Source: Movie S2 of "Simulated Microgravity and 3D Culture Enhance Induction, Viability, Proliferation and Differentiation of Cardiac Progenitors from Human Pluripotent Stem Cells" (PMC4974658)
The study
The authors induce human pluripotent stem cells towards cardiomyocytes, dissociate the early cardiac cells, force them to aggregate in microwells into "progenitor cardiac spheres", and compare three conditions: 2D culture under standard gravity (2D-SG), spheres in suspension under standard gravity (3D-SG), and spheres given 3 days of simulated microgravity on a random positioning machine (3D-MG).

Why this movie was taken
It is the 3D-SG member of a set of three, one per condition, recorded at differentiation day 20. The text cites it with the IMR-90 iPSC experiments (activin A and BMP4 induction, spheres made from day 4 cells), so that line is likely but not stated for the movie. Single panel, greyscale transmitted-light view, apparently without fluorescent markers; the dark bodies are the cardiac spheres. No drug treatment is mentioned. Frame interval, duration and scale are not given.

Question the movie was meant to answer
Do the spheres in this condition show spontaneous contraction at day 20, and if so, in how much of the culture?

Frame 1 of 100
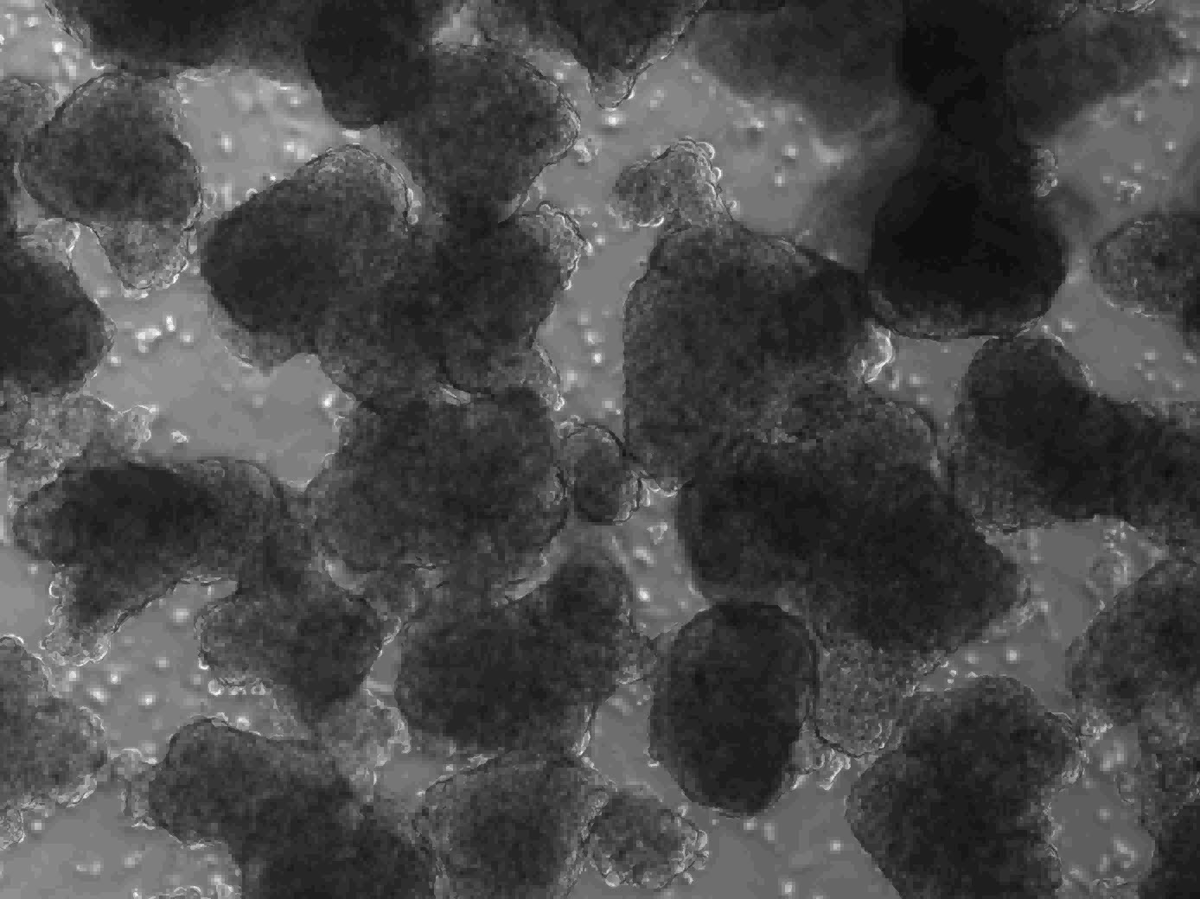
These are cardiac spheres at differentiation day 20: human stem cell-derived cells that were pushed toward the heart lineage, dissociated as early cardiac cells, re-aggregated in microwells and kept in suspension at normal gravity. A sphere that has made working cardiomyocytes should beat without stimulation. In such immature cells, pacemaker current and calcium cycling are known to depolarise the membrane, calcium influx triggers release from the sarcoplasmic reticulum, and sarcomeres shorten; gap junctions then spread the excitation so that joined cells contract together. The movie asks whether this happens, and in how many spheres, because each beat should tug the sphere's edge and drag whatever is attached to it.

The cells have held together as compact, multilayered tissue, thick enough to block most of the light. Many aggregates are no longer single spheres: they form lobed or elongated bodies joined at broad necks, so neighbours have probably fused, although some may simply overlap. If fusion has linked their myocytes electrically, one pacemaking region could drive several lobes. Paler, looser knobs of rounded cells cling to some margins, perhaps non-myocytes or cells being shed, and small bodies lying between spheres are probably single cells or debris. Contraction cannot be judged from one frame, nor can cardiomyocyte content without a marker.

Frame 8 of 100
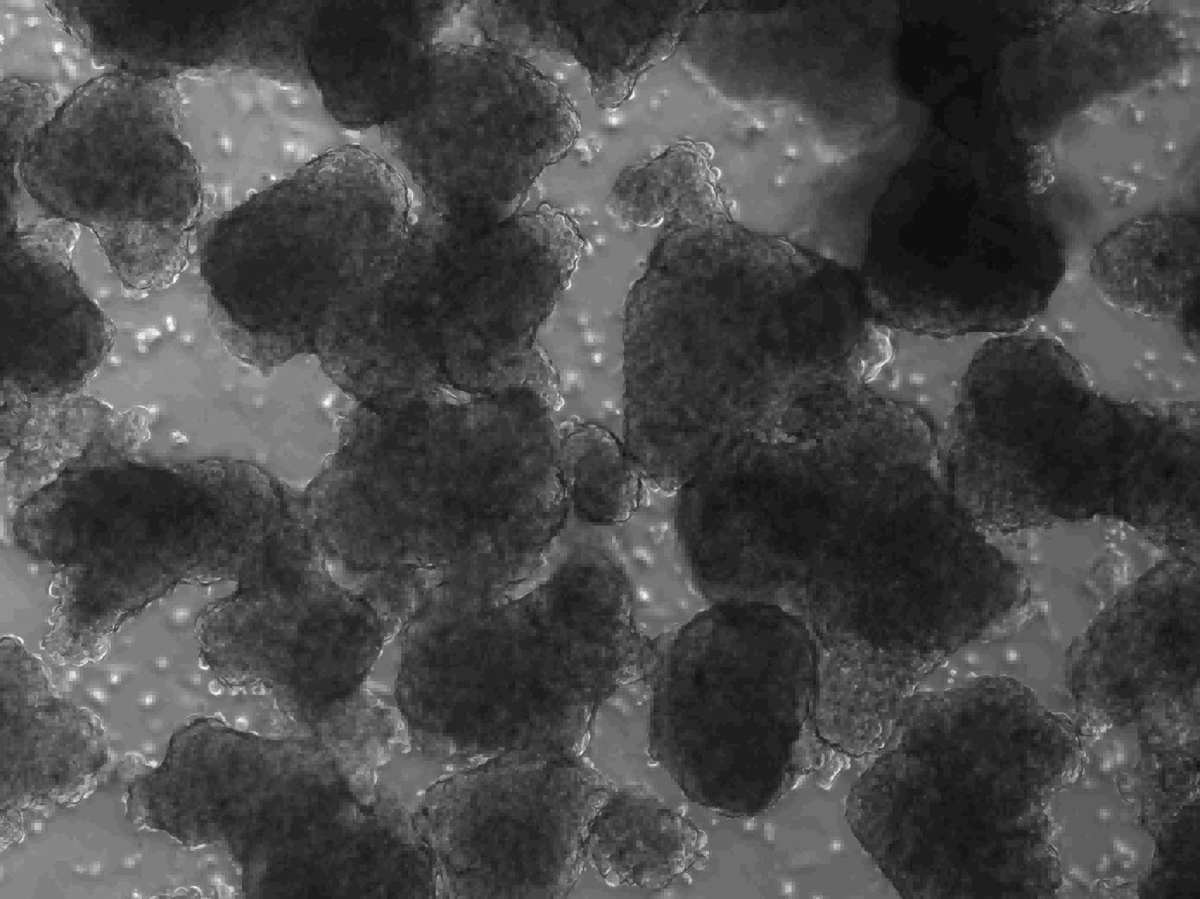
Two separate parts of the culture now move abruptly after several still frames, which is probably the start of spontaneous beats. The elongated body at the lower left goes first: around frame 6 it pushes its blunt end outward. Shortening myocytes deeper in that mass could displace a passive end this way, so outward movement need not mean relaxation. About two frames later the thick, dark aggregate in the upper culture and the blurred masses it is joined to move together. Its free lower margin pulls up toward the joined tissue, opening a gap from the neighbour below, and the small cell cluster on its flank shifts with it. The masses above stir about a frame before that margin does, so the pull on the thick aggregate may come partly from them.

Most other aggregates and the scattered small bodies stay put, which argues against stage movement or general fluid flow. Active tissue is therefore patchy so far, though other spheres may simply be between beats. Recoil and repetition are still needed to rule out a one-off shift, and nothing yet shows that the two regions are electrically coupled.

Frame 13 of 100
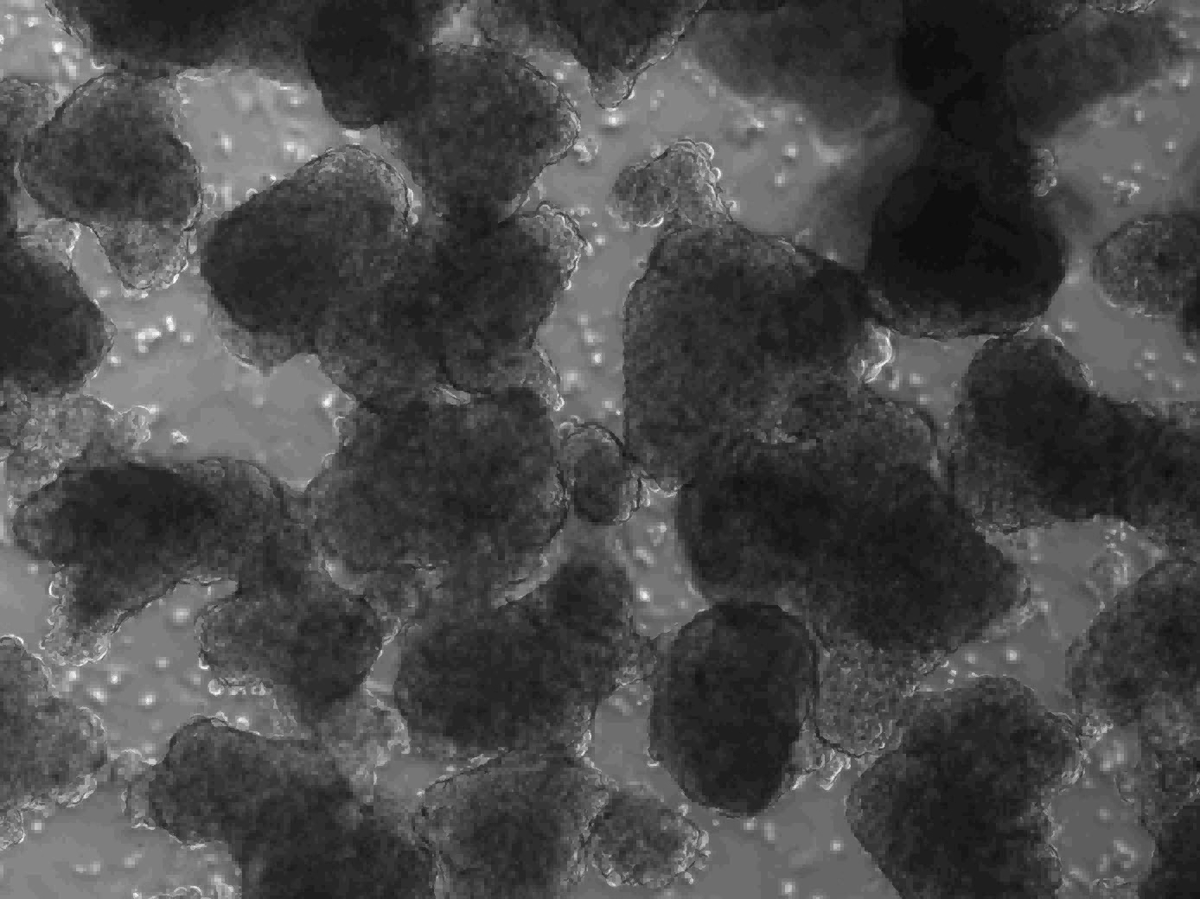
The displaced tissue now returns most of the way to rest, as expected after a heartbeat-like twitch. The thick dark aggregate lets its free lower margin sink back toward the neighbour below over several frames, with about a third of the displacement still left at the end, and its flank cell cluster follows. That return is more gradual than the abrupt upward pull, as expected if myocytes shorten quickly and then lengthen as calcium is pumped back into stores and out of the cell, with stretched tissue supplying the elastic recoil. The elongated body at the lower left draws its blunt end back in and is already at rest by about frame 9, so the two masses relax on different schedules, whether or not they share a trigger.

Recoil argues against a one-off slip or lasting drift, but a second beat is needed to show rhythm. In the last frame a third region stirs: the large body below the lobed mass left of centre and the sphere beneath it begin to shift, probably the start of a contraction in tissue that had been quiet. Most other aggregates hold their outlines, apart from small shifts in central tissue touching the thick aggregate, which it probably drags.

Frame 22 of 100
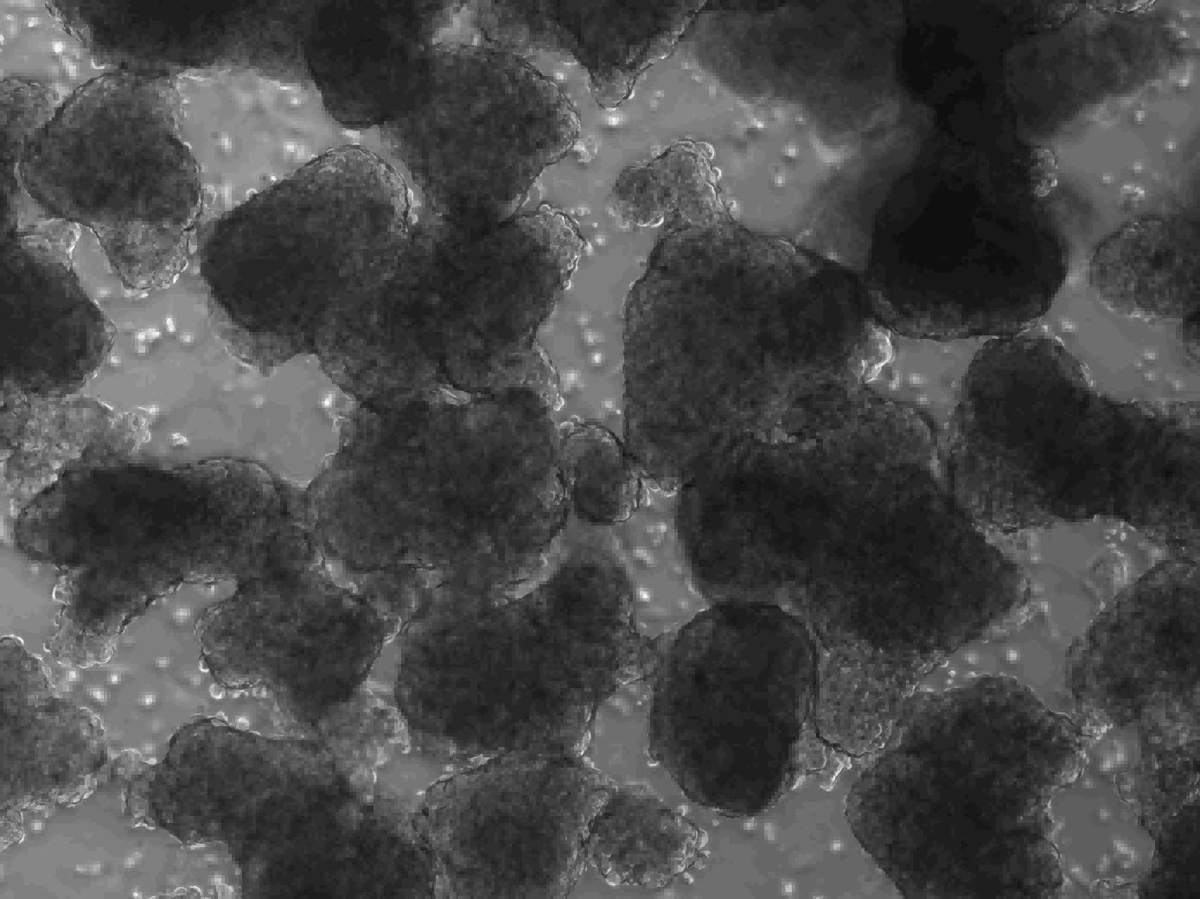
Several separate parts of the culture contract in turn. First, the large body below the lobed mass left of centre and the sphere beneath it twitch together, peaking at frame 14 and recoiling by about 17, while the small ragged sphere beside them is pushed aside. Their movement starts in the same frame, which fits electrical coupling or one mass simply pulling the other. As they relax, the rounded lower lobe of the mass left of centre bulges its free flank outward around frame 16 and recovers, perhaps excited or stretched by its neighbour.

After a short quiet phase, the large notched aggregate at the lower right twitches around frame 21. Then, in the last step, the bent, lobed aggregate at the left abruptly draws its ragged lower tail of loose cells inward, and its joined lobe bulges downward. Myocytes shortening inside the dense part would pull the softer tail along; the lobe could be contracting too, or be pushed. The oval sphere at the far right changes shape at the same moment, with quiet tissue in between, so the coincidence need not mean coupling.

The thick dark aggregate in the upper culture finishes its slow recoil and then rests. Different regions are therefore not driven on a common schedule, and contraction is more widespread than the first beats suggested.

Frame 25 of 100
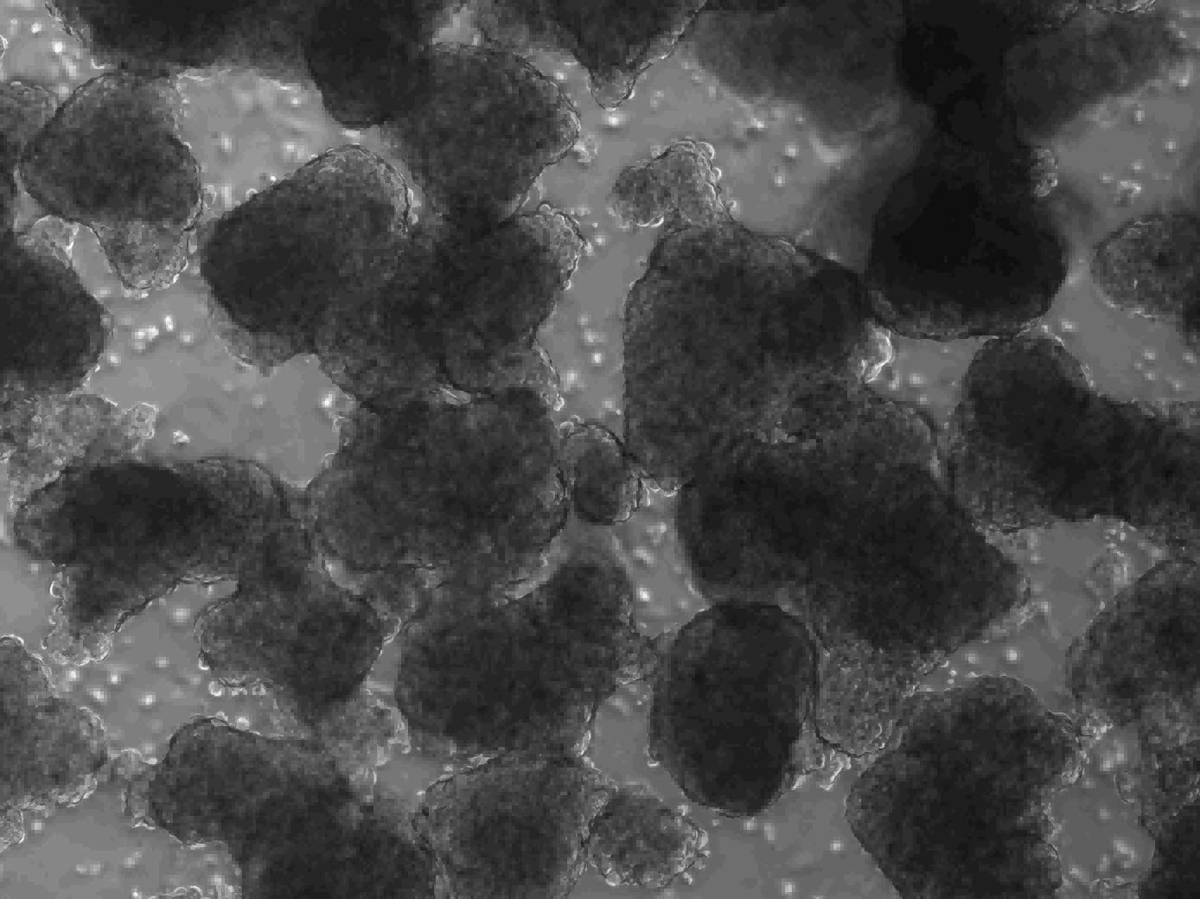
A second body fires as its neighbour relaxes. The lobed aggregate at the left eases its ragged tail of loose cells back outward from the dense body, as expected if calcium is being cleared from the myocytes and stretched tissue is springing back. Partial recoil makes the earlier inward pull look more like a twitch than a slip.

About two frames after that aggregate began to pull, the dark sphere at the left edge starts a contraction of comparable size. Its free edge slides toward the thin cell bridge on its upper side, the bridge is pulled inward, and the pale, loosely packed mass below is pushed farther into the open space with its tip rounding up. Such opposed movements do not fit whole-field drift. Myocytes in the dark sphere are probably shortening and squeezing or tugging the paler tissue, though contact with the relaxing aggregate could also move it passively, and excitation could have crossed from one to the other.

The oval sphere at the far right and the notched aggregate at the lower right return to rest. The thick dark aggregate in the upper culture and the central spheres stay quiet, further evidence against one culture-wide rhythm.

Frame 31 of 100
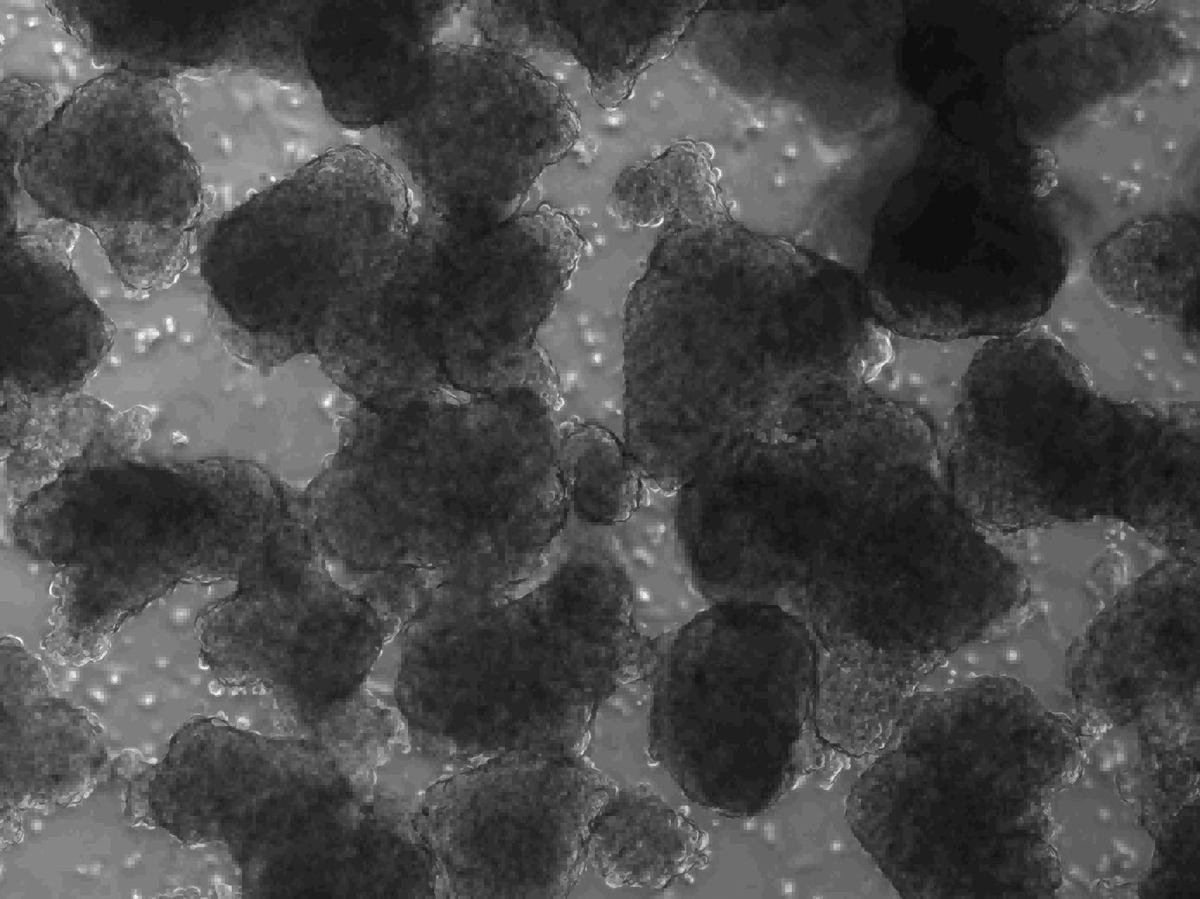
The dark sphere at the left edge now relaxes, completing a twitch of its own. Its free edge holds its displaced position for about a frame, then slides back over the next two or three, and the thin cell bridge on its upper side shifts with it. The pale, loosely packed mass below withdraws from the open space over the same frames, leaving only a small residual displacement. Recovery in step fits loose tissue that is mechanically tied to the dense sphere and follows when its myocytes stop pulling or squeezing, though contractile cells in the pale mass beating with the sphere would look the same.

The lobed aggregate just below stays almost still during this return, which weakens the idea that its relaxation was simply pushing its neighbours. It could still have excited the sphere through contact, but one cycle cannot show conduction.

The small ragged sphere at the lower edge shifts sideways from about frame 28 and stays displaced, and the loosely edged sphere at the lower left edge moves briefly. Whether either contracts or is pulled by tissue outside the view is unclear. The thick upper aggregate and the central spheres remain at rest, so contraction is still local.

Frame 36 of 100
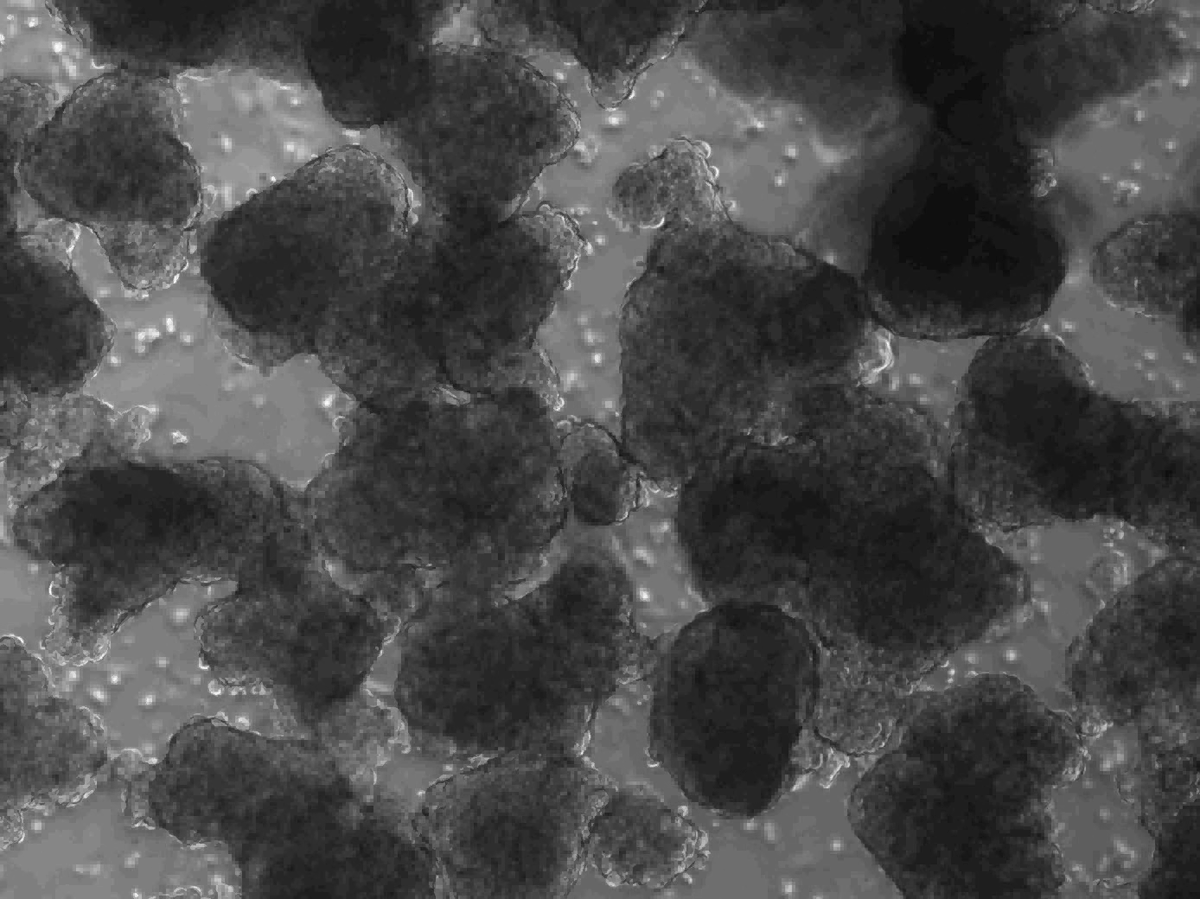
The thick dark aggregate in the upper culture beats again, about 25 frames after its first beat. Around frame 33 its lower margin, flank cell cluster and the blurred masses above it repeat almost the same movement as before, at nearly the same size, and much of it has recoiled by frame 35. Repetition of the same deformation after a long rest makes spontaneous beating the best explanation: pacemaker currents would have carried some of its myocytes back to threshold.

About a frame later the notched aggregate at the lower right and the tissue beside it at the right edge contract together. Then, in the last step, the large central aggregates begin to move. Their upper mass shifts toward its free flank and carries its pale knob outward, the corner touching the thick aggregate is dragged down and inward, the seam with the lower mass deforms, and the small sphere wedged at the flank is pushed aside. Myocytes shortening inside the dense parts would strain the seam and move the softer attachments, though which mass generates the force is unclear.

The central tissue starts about three frames after the thick aggregate it touches, so excitation could have crossed the contact, but one sequence cannot separate this from chance. The left-side aggregates remain at rest.

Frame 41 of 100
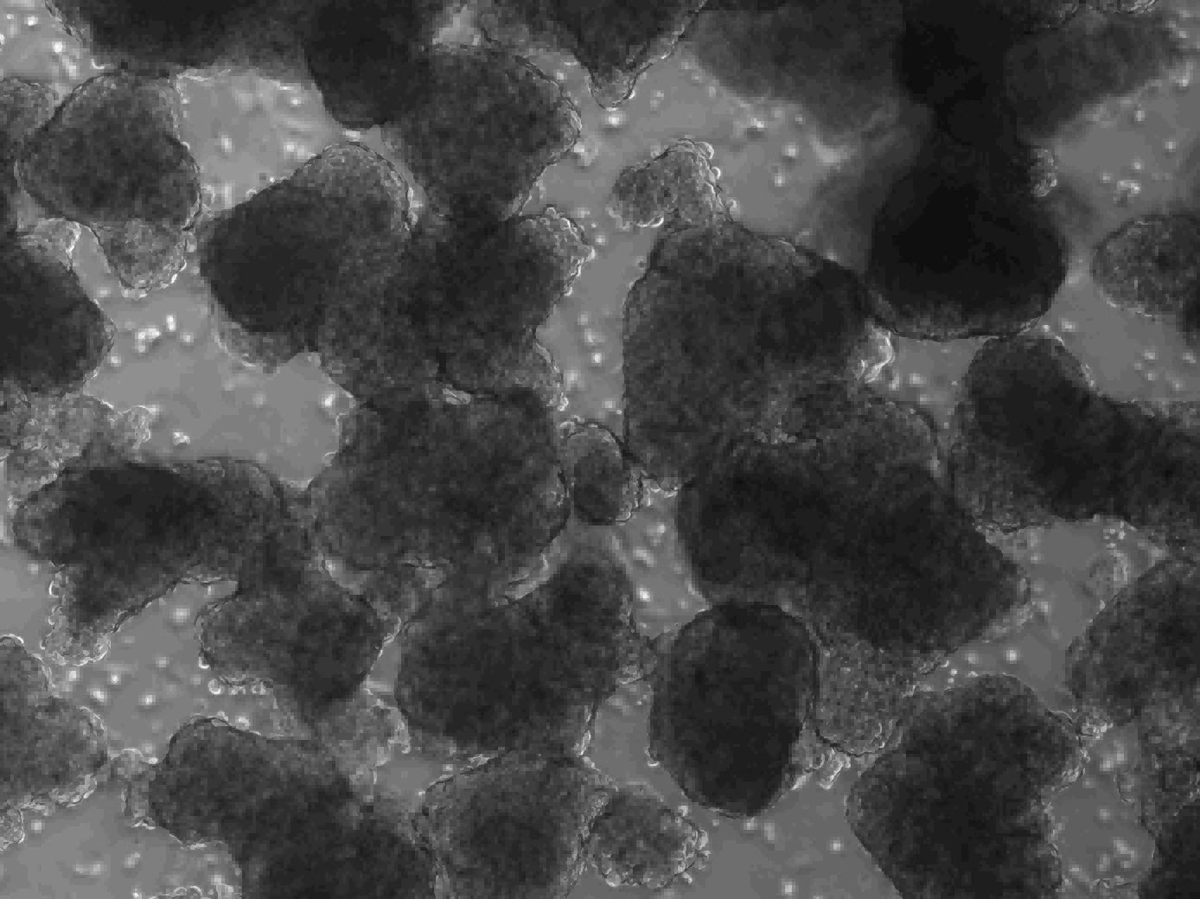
The large central aggregates reach peak shortening about a frame into this interval and then relax. The seam between their upper and lower masses settles, the small sphere wedged at the flank swings back, and the loose tissue below the lower mass spreads out again by about frame 39. This fits calcium clearance and elastic recoil after a twitch, with the soft tissue passively following the myocytes.

As they relax, the neighbouring lobed mass left of centre contracts. Around frame 40 its pale knob swings outward and its lower seam slides, and over the next frame its rounded lower lobe pushes its own free flank outward. The mass is probably shortening itself rather than being moved by the central tissue, because the central tissue is already returning to rest. It starts about four frames after the central masses, so excitation may have crossed the contacts, directly or through the wedged sphere, but one sequence cannot show that.

The thick upper aggregate, which beat before the central tissue did, is back at rest. On the left, the uppermost sphere and its pale knob shift as the lobed mass moves, and are probably tugged along.

